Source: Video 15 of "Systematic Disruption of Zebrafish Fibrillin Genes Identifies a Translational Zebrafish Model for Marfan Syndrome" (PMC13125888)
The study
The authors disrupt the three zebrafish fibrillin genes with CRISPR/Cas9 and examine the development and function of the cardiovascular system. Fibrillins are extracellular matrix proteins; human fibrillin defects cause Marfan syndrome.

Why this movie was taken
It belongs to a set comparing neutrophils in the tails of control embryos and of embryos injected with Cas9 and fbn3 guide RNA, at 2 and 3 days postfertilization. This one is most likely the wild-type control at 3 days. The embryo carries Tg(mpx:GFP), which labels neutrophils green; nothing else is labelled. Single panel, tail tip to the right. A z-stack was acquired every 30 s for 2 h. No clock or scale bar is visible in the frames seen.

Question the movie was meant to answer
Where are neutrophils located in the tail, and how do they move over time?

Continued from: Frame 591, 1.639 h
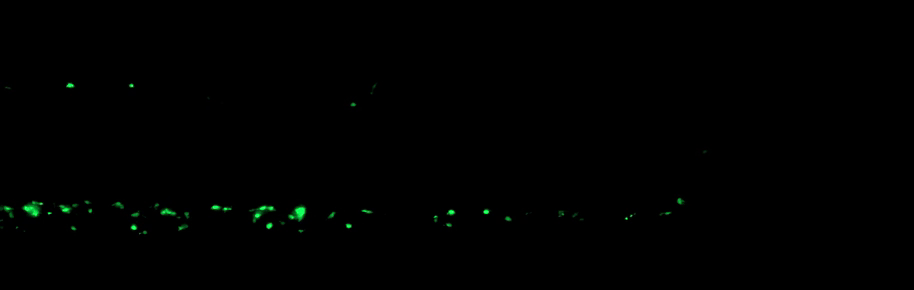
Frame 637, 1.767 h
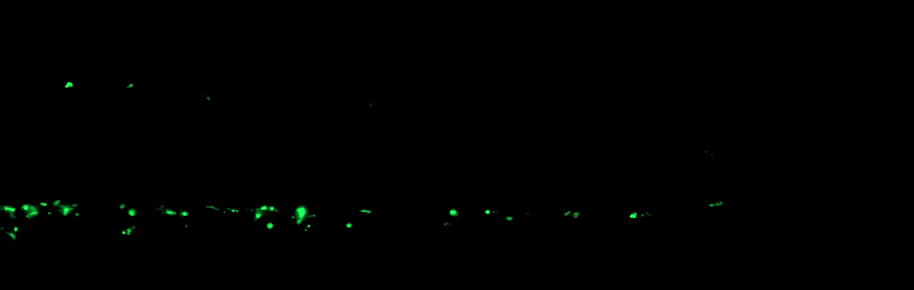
The neutrophils near the tail tip now crawl in opposite directions, which undercuts the trunkward trend I noted last time. The tip-most cell itself turns round at about 1.65 h and steps steadily tailward, drawing out into a slim form and regaining in about six minutes most of the ground it had lost, roughly one cell width per minute. Its ventral neighbour continues trunkward from about 1.70 h. A common attractant in this region is unlikely. Just ahead of the trunkward crawler, the specks regather into a bright body by 1.725 h, favouring thinning over departure.

At the trunk end, a ventral round neutrophil gathers by 1.661 h and stays nearly still. A second appears at the edge of view at 1.725 h, throws a thin process tailward, and by 1.767 h has shifted its signal into a wedge beneath the round cell, probably as its rear contracts. Arrival from the trunk or from depth both fit.

The large cluster opens into a round body and a ventral crescent, showing that its cells rearrange internally. The next cluster takes contact from a dorsal cell, then compacts. Mid-niche, two neighbours thin into a beaded strand during the last minute or so.

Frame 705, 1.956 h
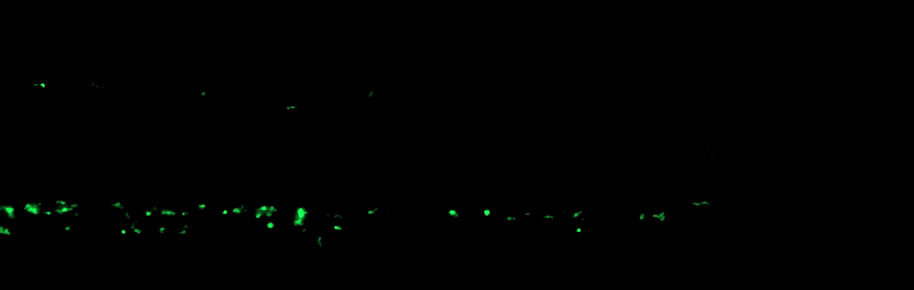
The niche neutrophils keep regathering in place, while dorsal ones crawl trunkward together. The large trunk-side cluster first opens, then draws in its small dorsal neighbour and condenses by 1.956 h as its ventral fragment disappears. Below it, the round cell fades by 1.861 h, and the wedge-shaped one bends ventrally, then stretches back trunkward, so its earlier tailward step reversed. The mid-niche strand regathers into separate bodies by 1.831 h, as expected after brief thinning.

Ventrally, several bodies appear or brighten, and one small cell beside the large mid-niche neutrophil moves farther ventral as it lengthens. Some cells may be leaving the niche, though movement in depth could also reveal them.

Dorsally, the brightest neutrophil steps trunkward quickly by 1.831 h, then slows. Its companion dims and follows, ending its long pause, and a newly visible faint cell heads the same way. A shared tissue path or local cue is possible, but another dorsal cell stays put and a niche cell near the tip moves tailward, so tail-wide recruitment remains unlikely.

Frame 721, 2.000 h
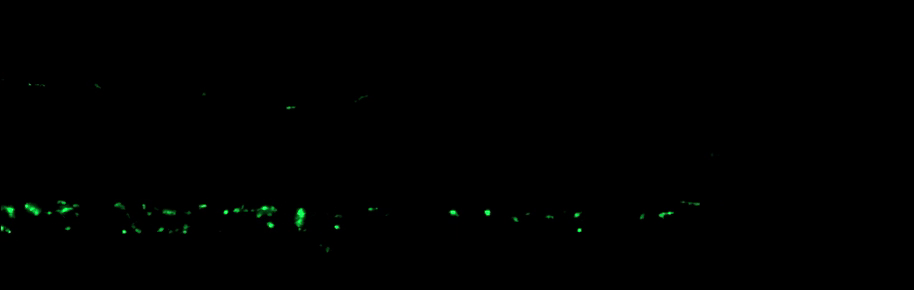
Neutrophils end the two hours still patrolling in mixed directions around a populated niche. Near the tail tip, a branched neutrophil draws in its trunkward arm and sends a thin process tailward by 1.978 h. In the next frame the process has become a bright front as the body narrows, probably through actin-driven protrusion followed by cytoplasmic flow. The tip-most cell first shortens, then reaches trunkward with a beaded extension, so the two approach each other while a third barely moves.

Ventral to the niche, the neutrophil that was lengthening gathers into a front farther ventral and tailward by 1.986 h, supporting crawling outward over mere depth change.

Dorsally, the trunkward movement largely stops: only the brightest cell still advances, thinning into a row of specks that reach trunkward. The faint cell that had followed the same direction brightens but hardly advances, its companion brightens in place and the mid-dorsal cell stays put, so any shared cue was brief or did not act on all of them. Most niche cells hold position, consistent with a reservoir plus local patrol.

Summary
The caudal hematopoietic tissue, inferred from cell position, probably houses most neutrophils while letting them crawl locally. They are densest ventrally near the trunk and sparse at the tail tip. Clusters I first read as fixed proved to be changing gatherings. The mid-niche group lets one cell go by 0.14 h, breaks up by 0.22 h and is one mass again at 0.45–0.80 h. It then disperses by 1.0 h, when nothing much larger than a single cell is left, and only a smaller gathering re-forms near 1.65 h. Near the trunk, one cell leaves a compact mass and joins the large cluster (0.79–0.87 h). Another leaves the trunk-most mass by 1.18 h, and that cell or one it touched returns by 1.26 h.

Individual neutrophils stretch, shift their contents forward and pull in the rear, probably through actin protrusion (or blebs, which can drive confined neutrophils; PMC6805013) and myosin contraction. Moving cells cover up to about one cell width per minute, with pauses and reversals. Others stay nearly still, including a large mid-niche body. Dorsally, the brightest neutrophil steps trunkward from about 1.0 h, and others head the same way at 1.8–1.95 h. At 2 h the band is still populated, with no sign of massed recruitment. Total signal falls by about a fifth, mostly after 1.2 h, through bleaching, depth changes or loss of cells.

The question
Partly answered. About 93–99% of the signal lies in a ventral band consistent with the CHT throughout. A few cells occupy dorsal tissue, the fin-edge region or positions ventral to the niche. They move mainly by short, stop-and-go crawling with mixed directions: clear examples are the crossing at 0.79–0.87 h, the excursion at 1.16–1.26 h, and the tip-most cell that crawls trunkward from about 1.43 h, then turns tailward at 1.65 h. Net exit is unclear, because cells fade and return with depth, crowded neighbours merge, and vessels are unlabelled. It is expected to be slow: about 10% of CHT neutrophils left over ten hours in younger embryos (PMC10427629). In another movie of the set (mmc15) roughly half the labelled area lies dorsal to the ventral band, so the compact pattern here fits a control but does not prove it. One embryo cannot show what fbn3 disruption changes.

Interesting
1. Neutrophils leave gatherings and rejoin, and one gathering dissolved for over half an hour. Retention may therefore act across the niche and not through fixed clusters, for instance by Cxcl12–Cxcr4, whose loss releases neutrophils from the CHT (PMC6684839). I am fairly sure of the exchange, not of the mechanism. Photoconverting single cells and blocking Cxcr4 would test it.

2. Neighbouring neutrophils differ in motility. Between mid-niche and tail tip, a round cell stays almost still for two hours while others crawl. It could be immature, resting or confined. The difference is clear, though identity between frames is inferred. Maturation and vessel reporters with faster stacks would help. The whole band drifts evenly at first and later more near the tip, and the gap between this cell and the large mid-niche body widens by about 6%, so drift and tail straightening or growth must be subtracted using a tissue marker.

3. Several dorsal neutrophils move trunkward late (about 1.8–1.95 h), but only the brightest continues to the end. A shared tissue path or brief cue is possible, yet the few cells and a stationary neighbour make chance plausible. Vessel and matrix labels, more embryos and directional statistics would test this.

